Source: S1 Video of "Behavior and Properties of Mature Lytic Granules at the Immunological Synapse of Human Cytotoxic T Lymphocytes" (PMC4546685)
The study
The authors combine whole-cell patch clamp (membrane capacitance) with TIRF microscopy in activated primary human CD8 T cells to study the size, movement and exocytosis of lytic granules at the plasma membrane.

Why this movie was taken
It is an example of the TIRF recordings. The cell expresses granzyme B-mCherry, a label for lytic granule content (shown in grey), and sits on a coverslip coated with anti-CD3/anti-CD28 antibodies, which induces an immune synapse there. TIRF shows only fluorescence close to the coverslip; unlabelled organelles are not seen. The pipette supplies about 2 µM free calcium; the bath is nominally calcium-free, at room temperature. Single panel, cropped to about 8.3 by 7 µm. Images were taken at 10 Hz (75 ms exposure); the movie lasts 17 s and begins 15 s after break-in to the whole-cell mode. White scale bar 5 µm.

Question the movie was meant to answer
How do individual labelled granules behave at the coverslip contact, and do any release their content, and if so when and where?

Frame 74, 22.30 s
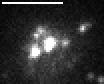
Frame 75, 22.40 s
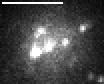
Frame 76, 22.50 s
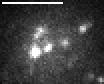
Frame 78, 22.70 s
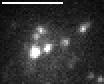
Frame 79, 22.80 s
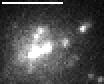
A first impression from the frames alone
Three releases in under 2 s surround a central granule that is skipped and fuses about 7 s later. Seen: releases at 22.3-22.5, 22.8-22.9 and about 24.0 s (the last small) come from granules on different sides of the remaining central granule, which stays compact until 29.7-29.8 s. Nothing similar is identified for 5.6 s before or 5.6 s after the burst. Inference: the timing looks clustered, as if a local signal or shared machinery raised fusion probability for a moment, yet the granule in the middle did not respond. That argues against simple contagion and for a local permissive state combined with granule-by-granule readiness. With five events, chance is a serious alternative.

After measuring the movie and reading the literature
Granule release burst: real, but consistent with chance
In one killer T cell, three granules really do release within about 1.7 seconds around a neighbour that waits until 29.7 s, but independently releasing granules would often give the same pattern, and the paper's own timing chart shows no clear bunching.

The tests that would show a shared local signal, calcium or actin imaging and fusion positions in many cells, cannot be run here. The timing test that can be run came out against the claim.

The sequence itself is real, in one cell. Clouds start at 16.7, 22.3-22.4, 22.8 and 29.7 s, each near a spot that vanishes. A much weaker release at 24.0 s is supported by a local halo, +8.6 grey levels against a quiet SD of 1.1. That spot loses only part of its light and later brightens again, so it may be partial release or one of two granules; the video caption counts only four fusions. The central spot stays bright and still until 29.6 s, though many of its pixels are clipped and a small loss could hide. 'Surround' is generous: two sources lie to the upper right, one to the lower left, 0.57-1.44 um away.

The interpretation does not survive counting. Five random events in 17 s put three within 1.7 s in 21% of draws. The trio is not unusually compact among visible spots, and a given granule is left out of a random trio 57-67% of the time. The central granule's silence argues against strong contagion, since it was the nearest neighbour of the first release, but gives no positive support to a permissive state.

The paper allows a wider timing test. Fig 4A draws each fusing granule as a bar coloured by cell; by eye I read 100 fusions in 21 groups. One group matches this movie with a 0.08 s residual and adds a sixth fusion just after the clip; the match is inferred. Only 1 of 14 groups with three or more fusions has three within 2 s, against 1.1 expected, and it is this one. Adjacent intervals <=0.6 s number 7 against 4.3 (p=0.13), those <=2 s 12 against 13.1. Reading error does not change this. Against my reading, the shortest intervals are consistently in slight excess (lowest p=0.058), a coupling of 10% of events would be found only half the time, and my groups do not fully agree with the per-cell counts in S1 Fig.

The source already reports docked granules that wait for tens of seconds or never fuse, and a fast 15.9 s phase. Beta-cell work found pairs within 1.5 um common by chance. Verdict: a real sequence, its timing very probably already plotted, adequately explained by granule-by-granule readiness at a high early rate; cause untested.

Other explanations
1. Short-lived local permissive state, about 8%. For: the 0.4 s pair; pooled excess at <=0.6 s. Against: calcium dialysed at about 2 uM with a nominally calcium-free bath; sources 1.1-2.6 um apart; pooled tests null. No calcium or actin channel, so untested directly.
2. Contagion or compound fusion, about 3%. For: 22.4 and 22.8 s are close. Against: the nearest granule to the first release (0.57 um) did not fuse for 7 s, and the second source is 1.61 um away against a granule diameter of about 325 nm.
3. Illumination or focus artefact, <1%. Against: clouds centred near the granules lost, with radial decay.
4. The 24.0 s event is withdrawal, not release, about 5%; the burst would then be two events. For: incomplete, gradual loss and later re-brightening; the S1 Video caption counts only 4 fusions. Against: localised halo; Fig 4A bar at the matching time.
5. The central spot holds two unresolved granules, one of which released unseen. Cannot be excluded because of clipping.

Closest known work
Nearest: PMC4546685 (source, opened). Same: very probably this cell's fusion times in Fig 4A; docked granules that wait or never fuse. Left as new: only the statement of where the successive releases lay relative to the late one, and the null clustering tests made here.
PMC8635970 (opened, passages): beta-cell insulin hot spots tested against simulated random events; two events within 1.5 um are common by chance, three or more are not, and events inside clusters are called independent. Differs: cell type, minutes scale, larger samples.
PMC3172191 (opened, passages): NK degranulation in locally hypodense actin, a known local permissiveness. Differs: NK cells, no burst timing in passages read.
PMC10233144 (opened, passages): review; granule exocytosis takes minutes; kiss-and-run in NK cells, only full fusion reported so far in CTL.
PMC3841761 (opened, passages): same laboratory's methods review; no clustering in passages read.
PMC5681557 (abstract only): compound exocytosis in mast cells.

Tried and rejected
- Illumination or repeated-frame artefact: rejected.
- The 24.0 s dimming as simple withdrawal: disfavoured by the annulus test with control sites.
- Temporal burst beyond chance in this movie: not significant.
- Spatial compactness of the trio: not significant.
- Pooled clustering in Fig 4A (jitter 5, 10, 20 s; shuffle across cells; triples; reading error; split groups): not significant, power checked.
- Searches for a CTL clustering test or general fusion hot spots: none found for CTL.

